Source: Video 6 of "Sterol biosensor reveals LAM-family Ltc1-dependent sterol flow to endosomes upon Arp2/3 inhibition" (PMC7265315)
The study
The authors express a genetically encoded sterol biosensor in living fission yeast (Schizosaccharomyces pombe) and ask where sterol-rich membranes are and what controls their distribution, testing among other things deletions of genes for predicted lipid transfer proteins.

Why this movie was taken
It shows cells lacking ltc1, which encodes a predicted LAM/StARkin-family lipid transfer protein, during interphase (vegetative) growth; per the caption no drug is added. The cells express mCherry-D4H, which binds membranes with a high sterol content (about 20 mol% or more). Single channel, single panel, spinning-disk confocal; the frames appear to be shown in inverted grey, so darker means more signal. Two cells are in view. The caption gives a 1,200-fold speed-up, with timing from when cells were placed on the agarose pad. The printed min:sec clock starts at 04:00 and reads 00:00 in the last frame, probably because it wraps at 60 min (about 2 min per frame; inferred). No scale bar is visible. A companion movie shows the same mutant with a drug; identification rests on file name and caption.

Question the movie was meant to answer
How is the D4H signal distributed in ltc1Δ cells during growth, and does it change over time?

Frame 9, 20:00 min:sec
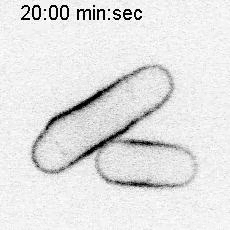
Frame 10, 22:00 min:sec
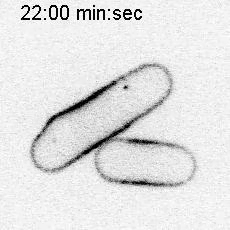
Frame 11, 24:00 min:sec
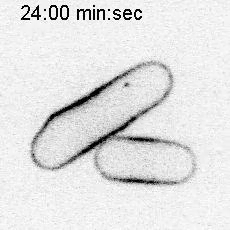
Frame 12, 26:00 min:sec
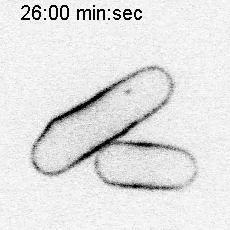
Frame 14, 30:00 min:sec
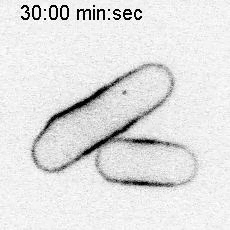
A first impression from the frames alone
Gradual lateral enrichment turns into a sterol-rich domain with sharp, stationary edges. Seen: D4H first tapers along the flanks. From about frame 8 on the neighbour-facing flank, and about frame 15 on the other, strong labelling begins to end in steps. The steps steepen at nearly fixed positions while the membrane just beyond pales. Inference: simple accumulation with diffusion should blur or broaden the edge. A fixed, sharpening edge suggests a barrier or template (eisosomes, cortical ER contacts, old wall), a cooperative phase-like separation, or stacked membrane folds. A D4H threshold could exaggerate the step by turning a shallow sterol gradient into an abrupt one. The two edges do not sharpen together, which argues against a single change of focus.

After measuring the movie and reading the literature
Sterol probe band gains sharp edges
In one fission yeast cell lacking a sterol-transfer protein, a sterol probe gathers along the cell sides and three of its four band ends become more abrupt at nearly fixed places; some ends in three other cells do the same, but fewer than half of all ends measured, and the file probably shows drug-treated cells.

The first reader saw a sterol probe gather on the sides of the longer cell and end in steps that stay put. This is partly right. After registering and straightening the cell, the core of both flanks darkens while tips and most of the membrane just beyond pale. Three of four edges steepen: the distance between two levels below the display limit shrinks 35→23, 37→21 and 41→29 pixels, and slopes nearly double, with slight overlap of intervals at the third. The bright level moves only 2-3 pixels, but the steepest point jumps at first, so "stationary" describes the later frames better. The fourth edge, by a bend in the outline, does not steepen. The small neighbour shows no sustained sharpening in 3 edges.

Focus and global gain do not explain it: pale-membrane width and background are constant. But the core is clipped, 58-75% of positions early and 95-98% late. Amplitude growth alone would steepen such slopes, and the true step height cannot be recovered.

The context probably needs correcting. V6 is captioned as untreated growth, yet the cell lengthens 2.4% and stops early, and it holds dots and a line like the invaginations of drug-treated mutant cells. V5 shows dividing, side-enriched cells and V7 looks like Video 5. I infer that files 5-7 are rotated and V6 is ltc1Δ with CK-666. Against this, the V5 upper cell lengthens only 5.5%.

Elsewhere 4 of 9 edges steepen: 2 of 4 in V5, 1 of 2 in wild type after wash-out, 1 of 3 in growing wild type, where the background changes. In total 7 of 16 edges in 4 of 5 cells. This is too few to call it general.

Cause is untested. The paper reports pole depletion and explains it by sterol left at ER-proximal sides. Fig 7D shows a mid-cell band with an abrupt end and Pil1 running past it, in one cell, which weakens an eisosome template. Fig 6B shows filipin all round a mutant cell whose D4H is confined to the sides, so a D4H edge need not be an edge in total sterol. I prefer side accumulation exaggerated by a threshold-like probe; phase separation, barriers, ER contacts and folds are not separated.

What remains new is a small time-course detail of a reported pattern. Unclipped raw data, a membrane marker in the same cell, and Pil1 and ER markers over time would decide it. Figs 3, 4, 8 and S1-S5 were not opened.

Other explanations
1. Clipping and rising amplitude. Clipping is real and a taller plateau alone would steepen slopes. Against as whole cause: levels 110-200 lie below the clip and the skirt retreats on a steady background. Explains all: 15%; contributes: very likely.
2. Focus or drift. Against: constant pale-membrane width, registration, different timing. 4%.
3. Eisosome template. In the one untreated ltc1Δ cell of Fig 7D Pil1 runs beyond the D4H band. The text puts invaginations of CK-666-treated ltc1Δ at eisosomes. 12%.
4. Cortical ER contacts or a barrier. Authors link side accumulation to ER-proximal membrane; no marker at the edge. 25%, overlaps the main account.
5. Phase-like separation. Fits converging levels; cannot be told from a threshold probe. 15%.
6. Stacked folds. The free dark band widens, 5.9→6.8 px, but the neighbour one does not steadily (6.8→5.6→6.1), and clipping widens both. Invaginations are documented in CK-666-treated ltc1Δ. Contributes: 20%.
7. Neighbour contact. Contact lies inside the edges and a free-flank edge also sharpens. 4%.

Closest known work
PMC7265315 (source, opened) is nearest: same side enrichment and pole depletion; left as new is only the change over time, 3 of 4 edges in one cell steepening at near-fixed places. PMC11437197 (opened by keyword; no match for sterol, D4H, ltc1 or CK-666): abstract has membrane flows depleting low-mobility proteins from growth zones, which could deplete poles, but this cell barely grows after frame 11. Seen in search results only: PMC10370159 (its preprint), PMC10746211 (D4H reporter in Candida albicans), PMC7304482 (ergosterol and ordered phases). Makushok et al. 2016, cited by the source for Tna1 sterol-rich domains, was not found or opened. Seven searches returned no title or opening on sharpening D4H edges.

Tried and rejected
Global gain or bleaching: background flat, core and tips move oppositely. Defocus: constant pale-membrane width. Outline bends as anchor: only one of four V6 edges matches and it does not sharpen. Claim that edges need neither mutation nor drug: narrowed, since for untreated wild type it rests on one V1 edge in a movie whose background changes. Claim that sharpening needs no growth: narrowed, since the first edge steepens while the cell still lengthens. Small-cell length tracking failed. First V5 growth value unreliable, redone.

